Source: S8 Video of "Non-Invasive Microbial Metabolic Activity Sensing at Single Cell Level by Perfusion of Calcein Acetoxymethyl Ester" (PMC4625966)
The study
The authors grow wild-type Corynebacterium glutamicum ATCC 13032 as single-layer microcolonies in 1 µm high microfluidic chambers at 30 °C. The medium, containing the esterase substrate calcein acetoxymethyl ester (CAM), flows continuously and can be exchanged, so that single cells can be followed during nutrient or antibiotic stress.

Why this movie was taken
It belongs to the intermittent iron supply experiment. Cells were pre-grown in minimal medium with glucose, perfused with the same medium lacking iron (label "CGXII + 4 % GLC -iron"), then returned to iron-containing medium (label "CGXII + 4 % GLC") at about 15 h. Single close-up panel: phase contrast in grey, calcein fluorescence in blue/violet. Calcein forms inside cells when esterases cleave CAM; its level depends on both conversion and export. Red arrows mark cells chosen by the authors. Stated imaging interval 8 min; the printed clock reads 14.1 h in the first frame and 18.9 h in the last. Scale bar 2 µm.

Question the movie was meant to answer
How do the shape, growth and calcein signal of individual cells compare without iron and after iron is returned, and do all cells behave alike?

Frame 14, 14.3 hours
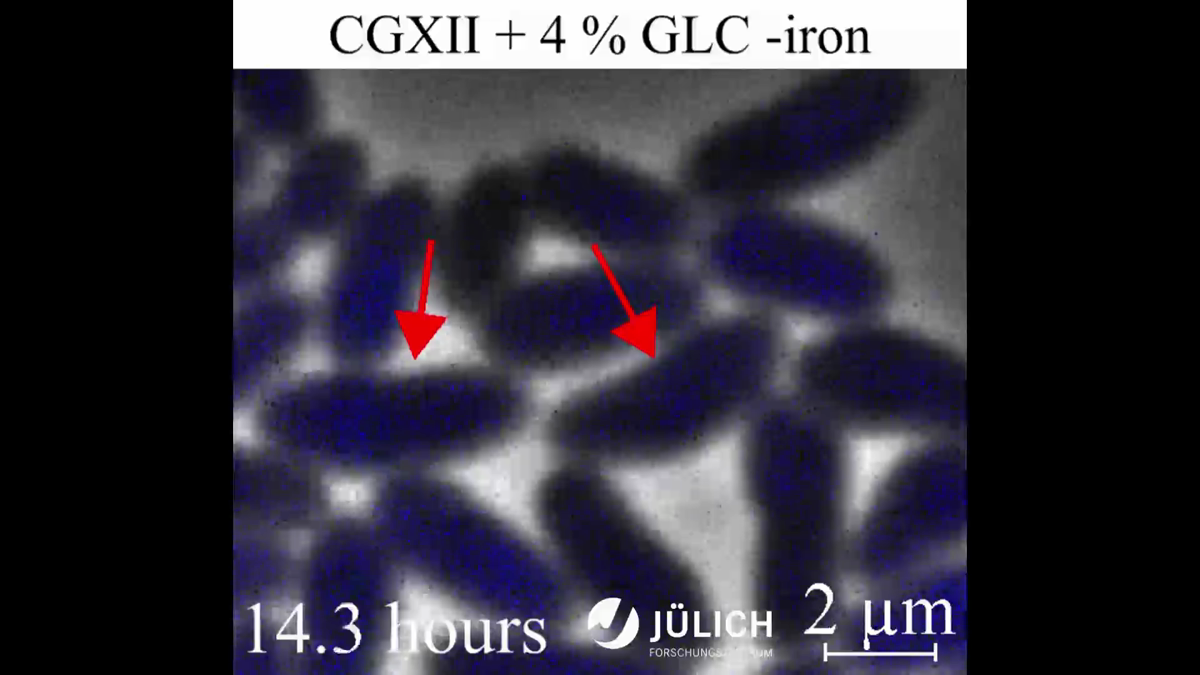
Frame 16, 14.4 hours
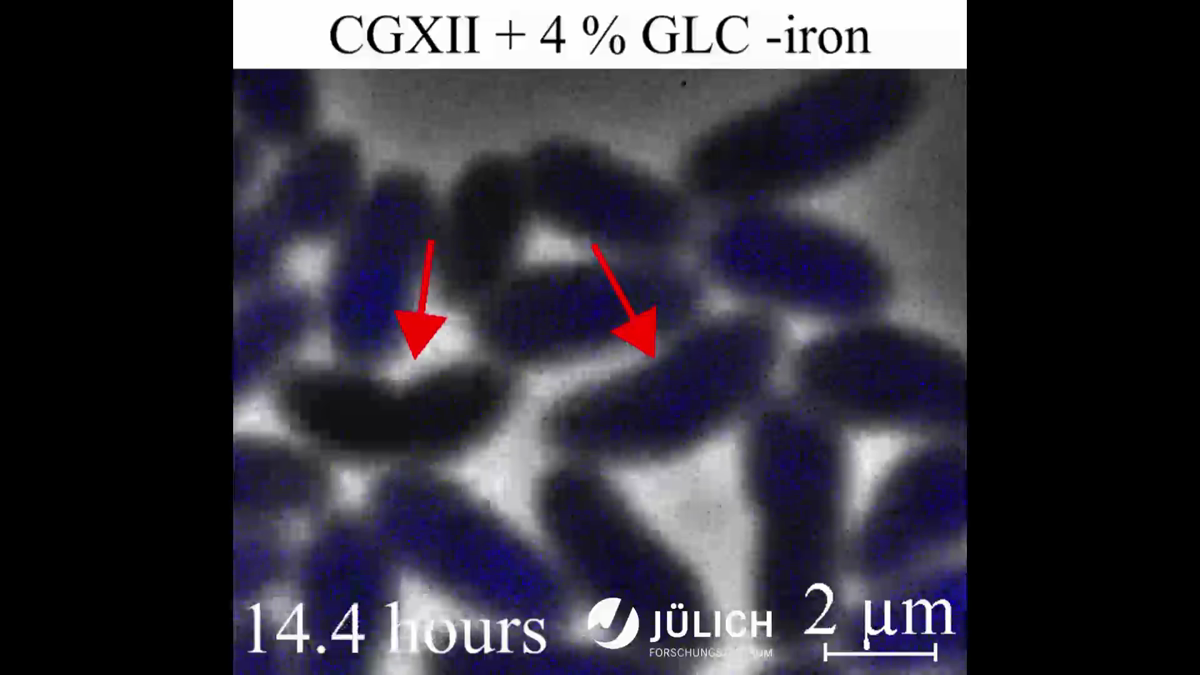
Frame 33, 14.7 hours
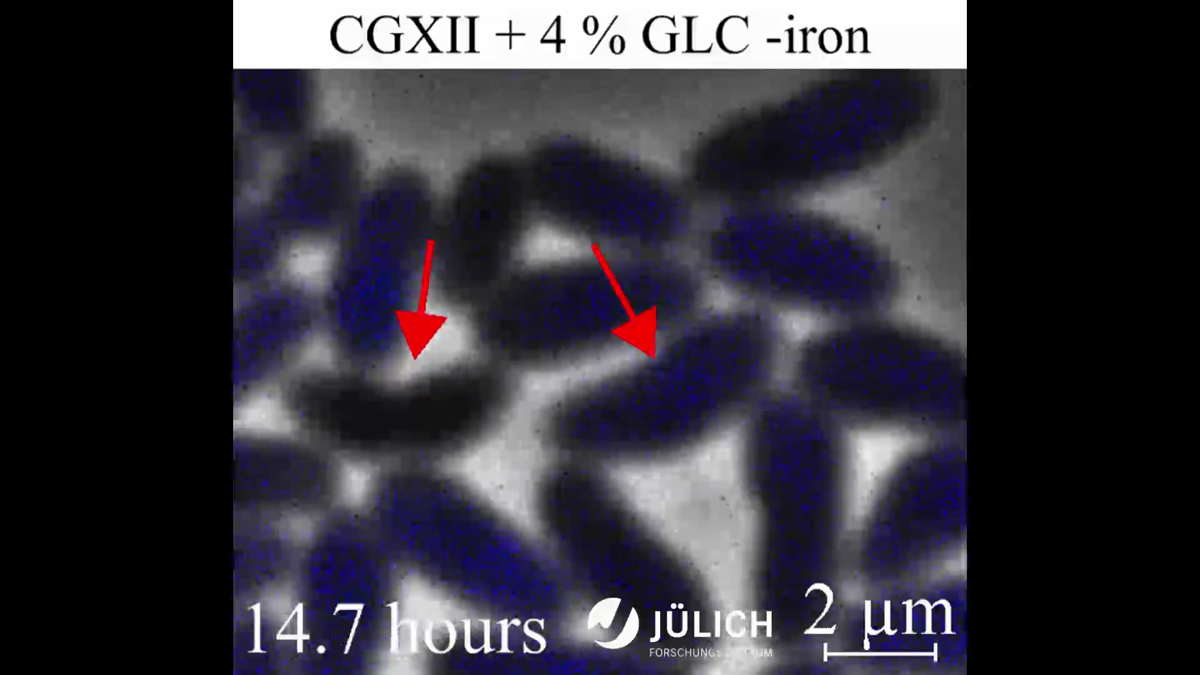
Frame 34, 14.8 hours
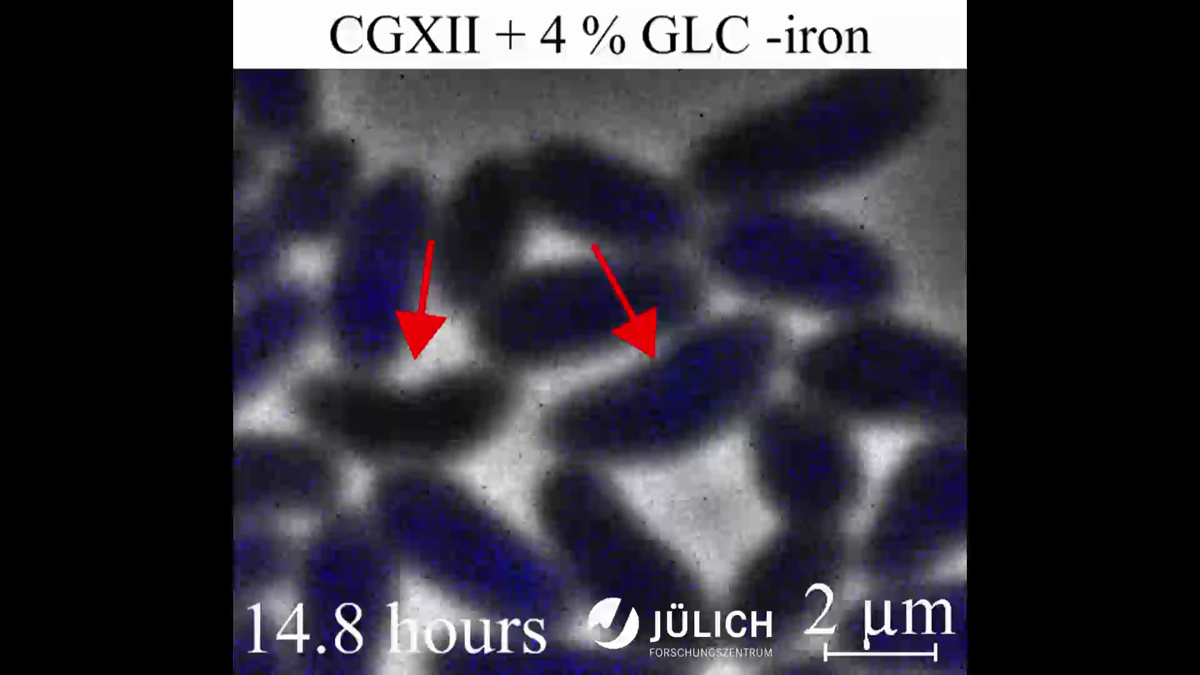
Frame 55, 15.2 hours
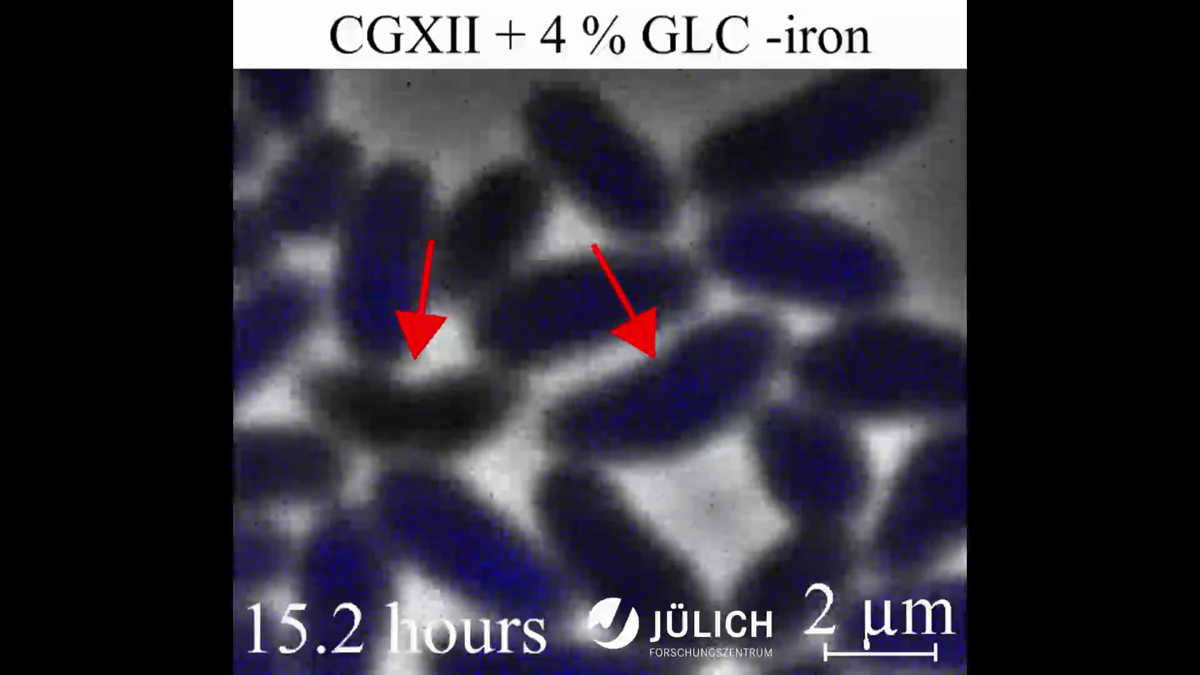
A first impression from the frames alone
Two adjacent, intact starved cells each collapse within one or two imaging steps, about an hour apart, losing dye and volume and bending. The frames show the left cell (14.3 to 14.4 h) and the right cell (15.3 to 15.6 h) losing nearly all calcein, shrinking and bowing away from the notched cell between them. No daughters separate. A thick-walled Gram-positive rod that shrinks and buckles suddenly probably lost turgor through membrane failure. No other cell in view clearly collapses in this way, so the clustering could mean sister lineage, a shared local trigger or chance. ATCC 13032 carries the CGP3 prophage, which is known to induce spontaneously in single cells, so prophage-driven lysis is a guess to set beside starvation damage, wall failure and uptake-related stress. The first collapse precedes the iron label, so returned iron cannot explain both.

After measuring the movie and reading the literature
Two starved bacteria suddenly leak dye and shrink
In one iron-starved colony, two neighbouring bacteria each lost nearly all their fluorescent dye and much of their size between consecutive pictures, about an hour apart, and did not recover while filmed; the authors already show these same two cells as lysed.

The claim covers two cells in one colony. No membrane-impermeant dye, phage reporter or prophage-free strain was used, so the cause is untested, and no independent repeat was found.

The first reader's description is right. Images repeat about six times in the file, so each event occupies one step. Between 14.3 and 14.4 h the left cell's calcein signal drops from 38.6 to 1.8 while three neighbours fall 5-13%; it loses a quarter of its area and bends, then shrinks slowly to about half. Between 15.3 and 15.6 h the right cell drops from 39.8 to 0.9 and its thresholded area falls 56%, overstated because it also pales; its new bending is weak. When complete medium returns, neighbours brighten 2.4- to 4-fold and these two stay at 1.7-6.2. The left's small rise is matched by the empty background. In S7 the ghosts' blue rises more, but that display is bright and smeared. Neither regrows; the right fades to a pale ghost. S7 shows the same drops, but it is the same colony.

Membrane failure, that is lysis, is the best reading, inferred from dye, shape and non-recovery. The left cell's staying dark for hours shows it did not empty at once. It died before the iron label, so iron return cannot explain it. The right cell cannot be dated against the switch in the movie, because the clock jumps exactly there; neighbours also dim in that step. The published trace puts the fall just before the switch.

Traced backwards, the two remain separate, about 6 um apart, to about 7 h. They are probably not immediate sisters; older kinship is untested. A search tuned on these two finds only them in S7 up to about 16.1 h. That is one adjacent pair. The paper plots a third lysing cell near 18.5 h that I did not locate, and S6 gave no confirmed ghost though a few candidates were not individually excluded. Clustering is therefore a hint only. Published prophage induction follows iron up-shift over hours, which fits poorly, but spontaneous induction is not excluded.

The source paper already reports this. Figure 8C and D outline these cells as lysed and lysing, 8B plots the drops, and the text cites S8 Video. Figure 7, population means, was not opened. A later paper from the group describes spontaneous death and pale lysed cells. Only shape detail is left: low interest.

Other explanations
1. CGP3 prophage induction (about 15%). FOR: the published iron up-shift work reports SOS and CGP3 induction in a subpopulation (1.28% of wild type at 4 h). AGAINST: that trigger is iron UP-shift over hours; the left cell collapsed before it and the right at or before it. No reporter or prophage-free strain here, so spontaneous induction is untested.
2. Immediate sisters (about 10%). S7 backtracking keeps two separate cells, 44-52 px (about 6 um) apart, from frame 381 to frame 303 (about 7 h), and suggests the right cell divided from another neighbour at frames 267-273. One automatic track, judged by eye; the left track is ambiguous before about frame 300. Older kinship untested.
3. Local trigger, first death promoting the second (about 10%). FOR: the only two accepted events in S7 to about 16.1 h were neighbours. AGAINST: one pair, about an hour's delay, other neighbours in view stay fluorescent; Fig 8B has a third lysing cell at about 18.5 h whose position I did not find. Chance not excluded.
4. Flow, pressure or osmotic transient at medium exchange (about 20% as contributor to the right cell). FOR: it falls in the switching gap and neighbours dim there. AGAINST: neighbours recover; Fig 8B dates the drop before the switch; cannot explain the left.
5. Focus loss, bleaching or display scaling (<2%): neighbours stay sharp and fluorescent, and S7 shows it too.
6. Active calcein export without damage (<5%): should not shrink the cell.
7. Division (<2%): no daughters seen.

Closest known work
Nearest: PMC4625966 (source; opened, passages and Fig 8). Same two cells, same dye-loss steps, called lysis. Left over: measured shrinkage and bending, and the adjacency of one pair.
PMC5007472 (opened, passages; same group, propidium iodide plus violet calcein): spontaneous single-cell death in C. glutamicum, <0.01% PI-positive; lysed cells described as non-fluorescent pale cells or debris (wording from its methods, for its stained cells generally). Resembles the right cell; not iron starvation.
PMC6173762 (opened, passages): iron up-shift induces SOS and CGP3 prophage in a subpopulation. Differs: trigger is iron return, read-out is a reporter over hours.
PMC8689514 (search hit, not opened): shrinkage upon death in yeast. PMC8372035 (not opened): beta-lactam lysis at single-cell level.

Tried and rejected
Watershed split the left cell after collapse, so those areas were discarded and replaced by a fixed threshold. The first optical-flow tracking gave no output. The first colony-wide search missed both known cases and does not count. The corrected search had its settings chosen with the two known cases in view: at minimum area 30 it finds only these two in S7 to frame 700 (left flagged at two time points). Looser settings add 1-2 unverified S7 candidates, and the same setting flags 3 in S6 (frames 267, 663, 669; the last two one position), none matched to a visible ghost in the sheet but none individually excluded. In S11 it gives many false hits. The third lysis of Fig 8B (about 18.5 h) was not located. Immediate-sister, focus and display-artefact readings were not supported.

